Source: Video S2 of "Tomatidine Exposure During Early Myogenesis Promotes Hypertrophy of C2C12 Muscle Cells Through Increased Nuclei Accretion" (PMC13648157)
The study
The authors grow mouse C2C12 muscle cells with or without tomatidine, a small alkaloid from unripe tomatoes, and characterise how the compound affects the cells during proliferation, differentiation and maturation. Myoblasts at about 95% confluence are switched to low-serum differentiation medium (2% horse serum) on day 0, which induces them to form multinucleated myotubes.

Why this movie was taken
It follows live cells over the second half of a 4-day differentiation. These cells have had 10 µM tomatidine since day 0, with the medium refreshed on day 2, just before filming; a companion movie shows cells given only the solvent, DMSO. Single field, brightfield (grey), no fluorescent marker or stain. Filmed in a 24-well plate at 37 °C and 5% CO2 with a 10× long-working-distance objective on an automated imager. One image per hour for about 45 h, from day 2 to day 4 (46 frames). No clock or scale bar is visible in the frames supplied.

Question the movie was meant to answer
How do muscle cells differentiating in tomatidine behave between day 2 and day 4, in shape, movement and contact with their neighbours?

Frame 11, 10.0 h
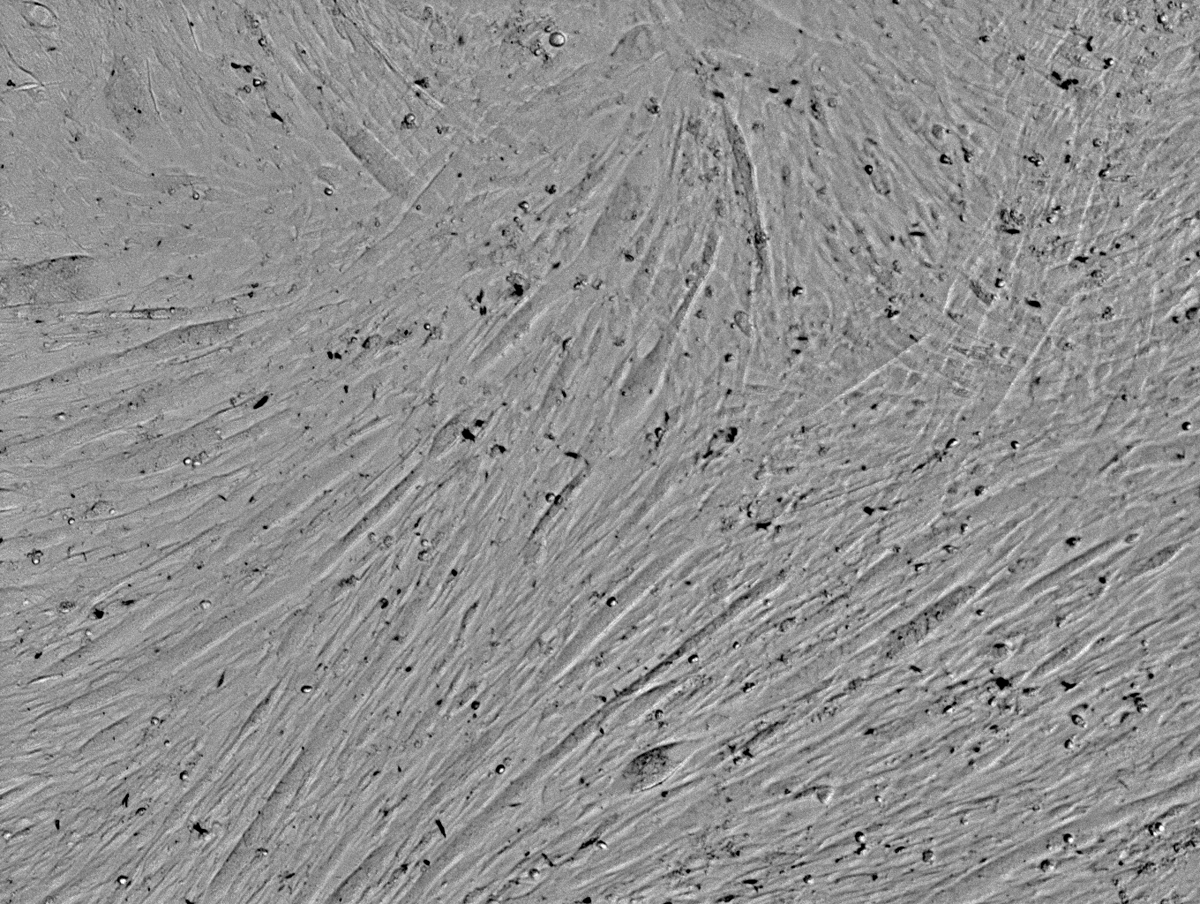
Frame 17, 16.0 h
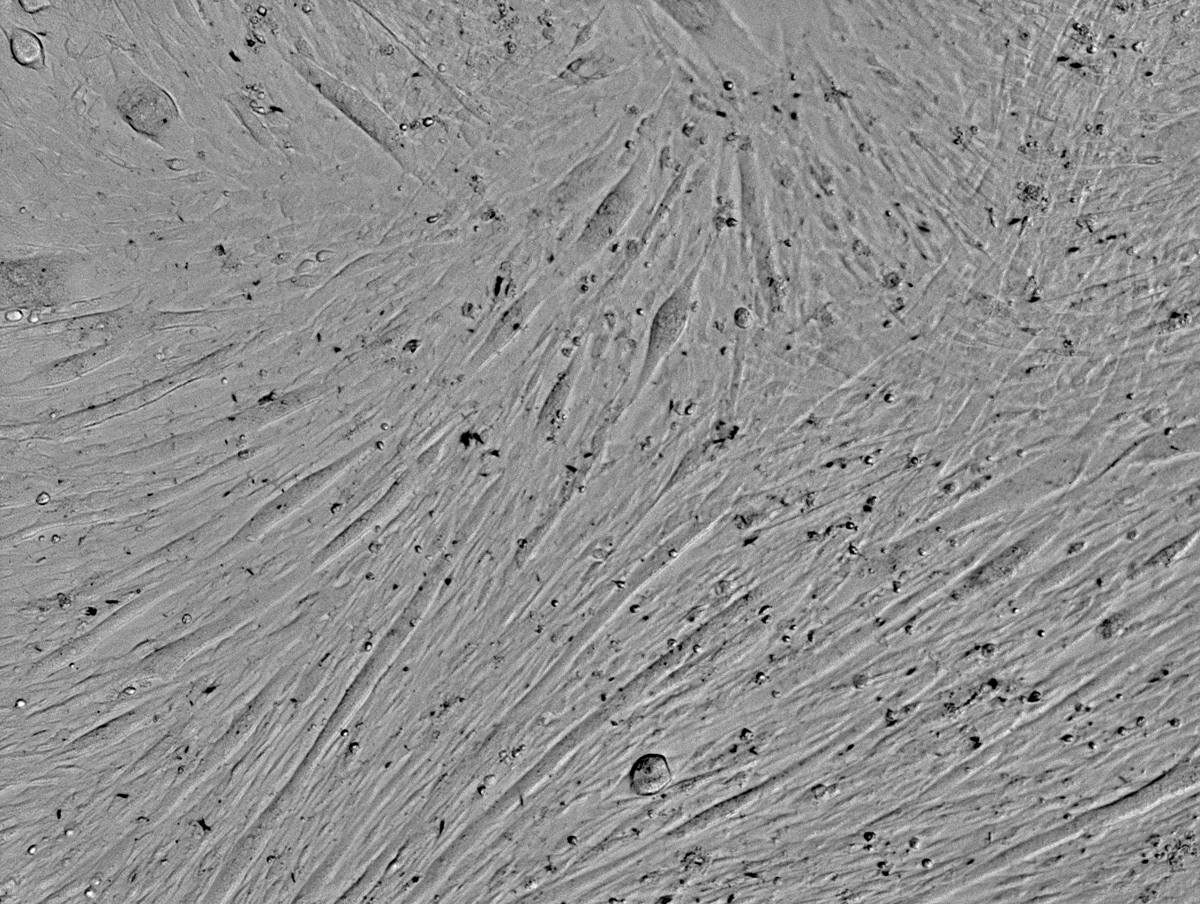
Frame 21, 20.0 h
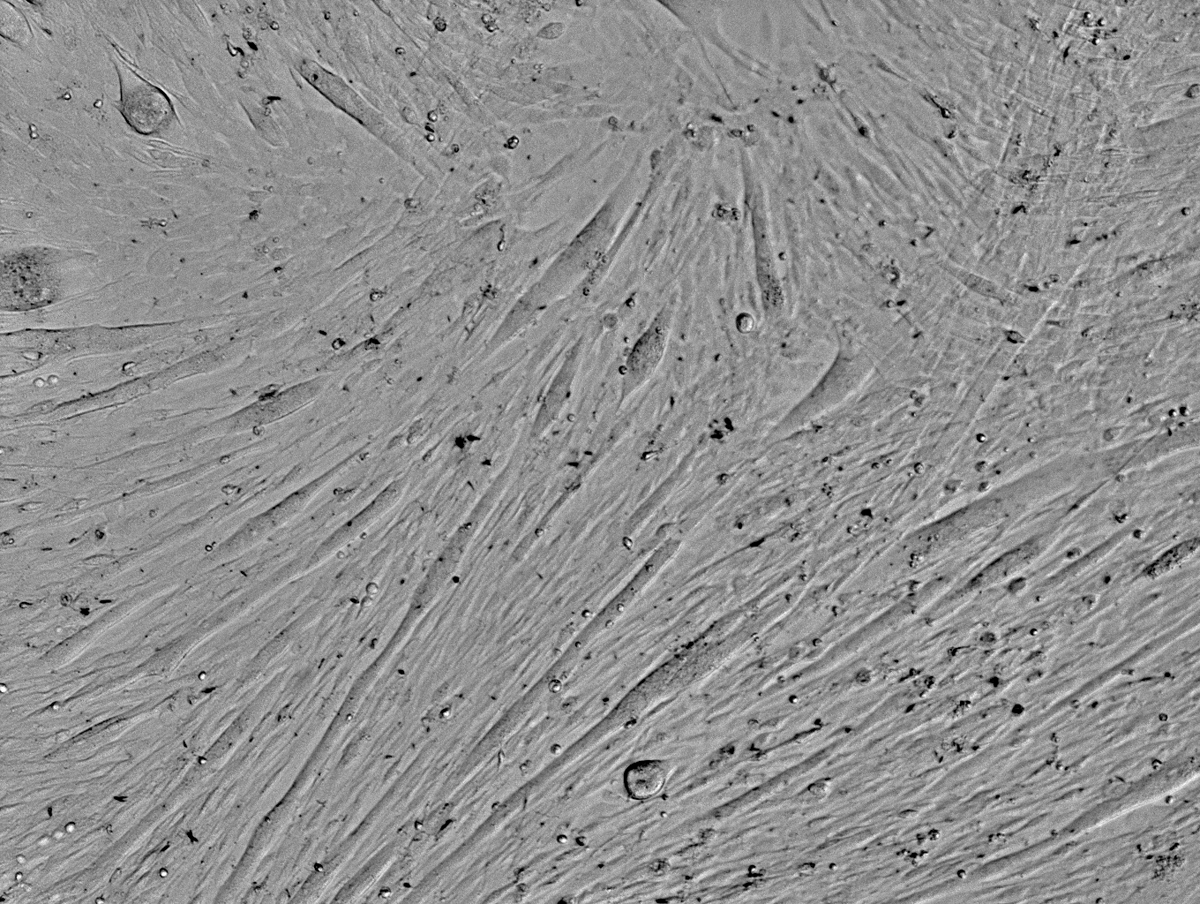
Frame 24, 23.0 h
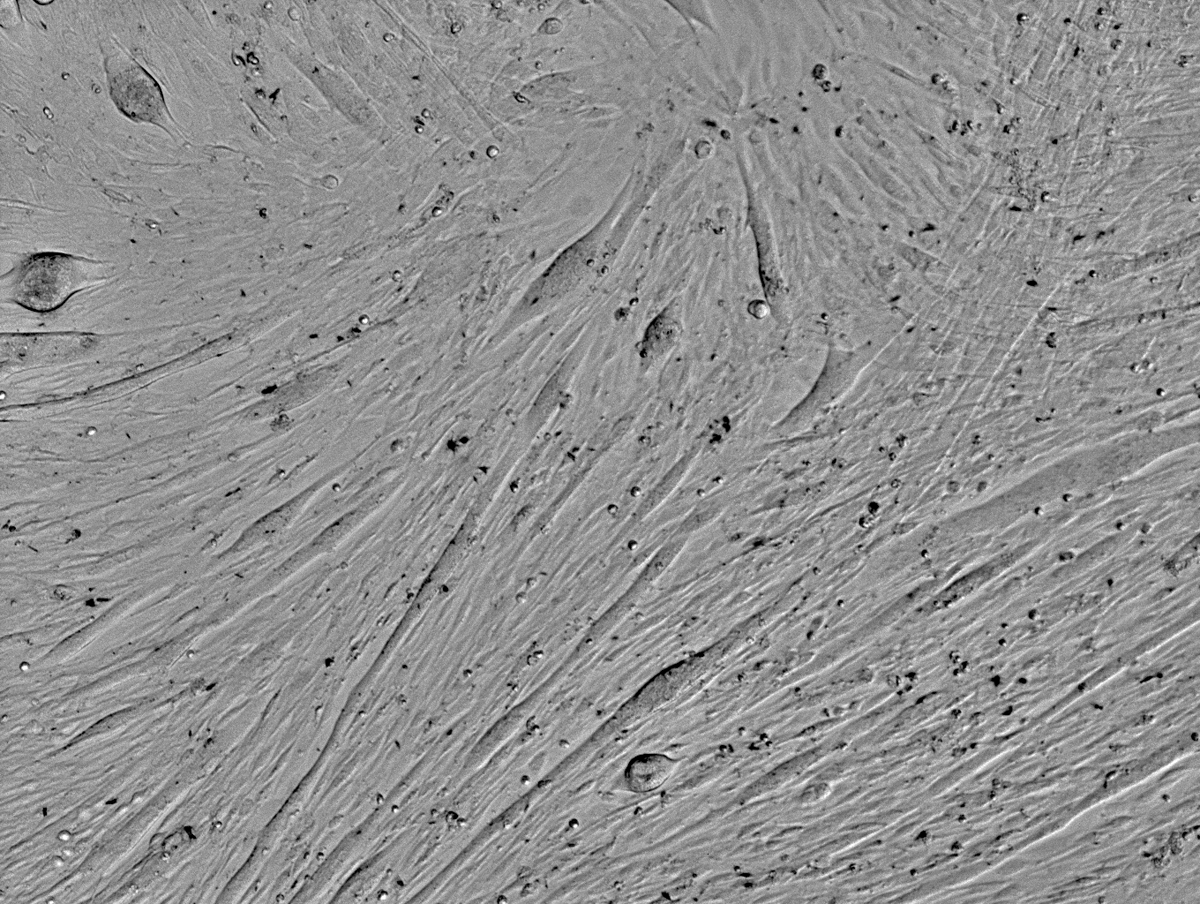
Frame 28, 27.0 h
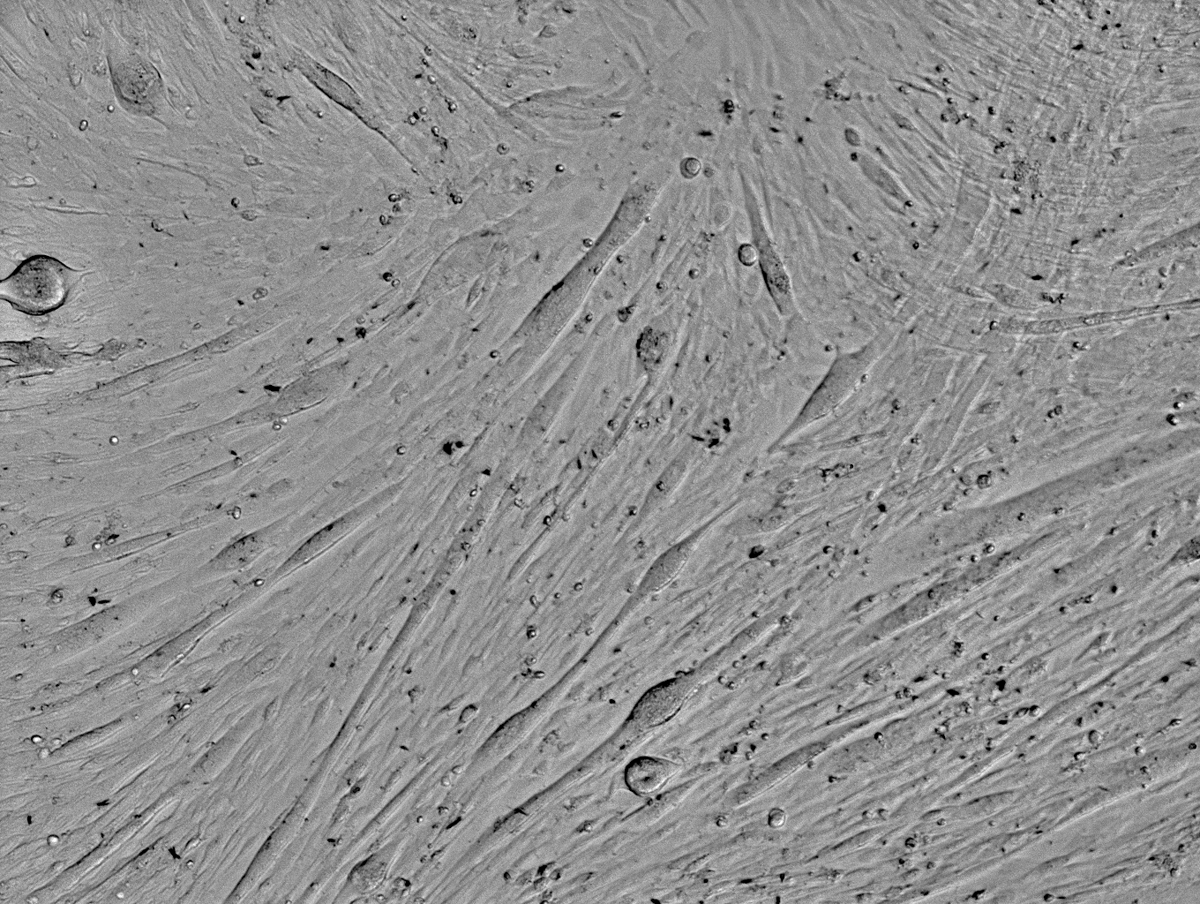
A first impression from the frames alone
Large spheres may be myotubes collapsed into viable myoballs, not dying myoblasts. At least the lower-centre and fan bodies arise from long straps that shorten to spindle, oval with a tail, then a sharply outlined sphere. They are much bigger than the width of nearby spindle cells, and the lower-centre sphere shows rounded internal structure at about 28 to 33 h. It stays round or nearly round from about 14 to 33 h and then respreads, which is a long time for a dying or dividing cell. Compact multinucleated muscle bodies formed on loss of anchorage or microtubules are known from other work. Nuclear number here is unknown. The left-edge cell, rounded by 25 h, instead appears dead at 31 h, so similar shapes precede different fates.

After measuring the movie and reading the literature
Muscle straps round up; few stretch out again
Of seven muscle cells followed as they pulled themselves into compact bodies, one clearly and one partly stretched out again, four were still compact at the end and one died; a similar round trip is seen without the drug.

Three tests that would settle this - nuclear count, permeability dye and myosin stain - cannot be run on unlabelled brightfield frames. What follows is shape and fate only.

Confluent muscle cells in low serum should lengthen and fuse. In this tomatidine field some do the opposite. Seven bodies were followed as they became compact; three of them became smooth near-spheres. The lower-centre strap, about 150 px long at 4-5 h, is a ball by 13 h and stays round or teardrop-shaped for about 20 h. It then becomes a tailed spindle, but ends granular with a vacuole-like spot, so "respreads" is only partly right. The fan strap contracts between 30 and 38 h into a ball about 50 px across that is intact at the end, a few hours later. The left-edge body looks much the same, then abruptly blebs and dies. So among three spheres there is one partial re-elongation, one unresolved and one death.

The clearest round trip is in a cell the first reader did not name. A spindle near (650,330) is compact at 21-27 h and lengthens again afterwards. It was granular and never a smooth sphere. The remaining three, a teardrop, a triangular cell and a V-shaped pair, are still compact at the end. Overall, two of seven re-elongated, one only partly.

In DMSO one wide cell becomes a near-round oval by 35 h and elongates by 39-43 h, though it too becomes vesiculated. Two straps swell at one end. The behaviour is thus not peculiar to tomatidine; with one field each and different focus and contrast, frequency cannot be compared.

Division is excluded by size and duration. Slow death remains the serious rival, at about 30%, strengthened by the granular endings. Multinucleation is inferred from volume, roughly 5-20 times that of nearby small round bodies, which may themselves be shrunken; "myoball" is a reasonable name, not a demonstrated identity.

The source text reports non-linear movement and fusion and assigns the 29% fall in multinucleated cells to fusion; it does not mention rounding. Its figures could not be displayed, so Fig. 4B may show such a body. Retraction might also lower the count, but nothing here tests that. The nearest paper opened shows myotube fragmentation under newt extract, a different event. Compact muscle bodies are familiar from memory only. This is a modest, real observation of a known kind. Dyes and stains across the 33 positions per well would decide it.

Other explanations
1. Slow death or detachment with the ball as a pre-lytic stage: about 30% for the lower-centre and fan bodies. For: left-edge death, granular or vesiculated ends in the lower-centre and DMSO cells. Against: about 20 h intact, later tails, the (650,330) round trip.
2. Mitotic rounding: under 2%. Too large and long, no division seen.
3. Large mononucleated or polyploid cell (separate axis, nuclear number): about 40%. Size favours several nuclei, but the small reference bodies may be shrunken dead cells.
4. Wrong link between strap and sphere: about 3-5% for lower-centre and fan, where every hourly step is visible.
5. Focus or optical artefact: about 3% for the shape change; a real problem for comparing tomatidine with DMSO.
6. Tomatidine-specific effect: cannot tell; DMSO has a case and there is one field each.
7. Aftermath of myotube-myotube fusion: possible for 1 of 7, the lower-right V-shaped pair; not seen for lower-centre or fan.

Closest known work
PMC4471912 (opened, keyword passages only): nearest opened paper. Same cell line, live imaging, large shape change of myotubes; but newt extract makes them fragment into separate cells, not compact into one body and re-elongate. Left as new against it: compaction of whole straps, with re-elongation in 2 of 7, in ordinary differentiation medium with tomatidine, and once in DMSO.
PMC13648157 (source, text opened): same movie; reports movement and fusion only.
PMC2658743 (search opening only): differentiated C2C12 resist cytochrome c-induced apoptosis.
PMC3279410, PMC1971230 (search openings only): microtubule state in myoblast differentiation, elongation and fusion; possible mechanism.
PMC8693863 (search opening only): myotube growth by fusion.
Myoballs made with colchicine or by loss of anchorage are recalled from memory; checks found no open paper to test this. A lead only.

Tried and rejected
A first circle fit used wrong start positions for lower-centre and fan and was discarded. The second failed on tailed or displaced targets (f14, f24, fan f40) and on five of six small round bodies; its random-position controls reached rim coverage 0.77, so coverage alone does not identify a sphere; random scores reached -26, against -95 to -130 for the best fits of the three spheres. The DMSO fits (-29 to -38) are only slightly better than random, though taken from another movie, so the DMSO shapes rest on the eye. Only fits whose overlay sat on the rim are quoted; small-body and strap sizes are read by eye from gridded crops. No event rate was compared between movies because focus and contrast differ (grey-level SD about 25 against 16). No micrometre sizes: no usable scale in the frames. Some other compact bodies in the field were not followed. Rejected: mitosis, drift, tracking confusion.

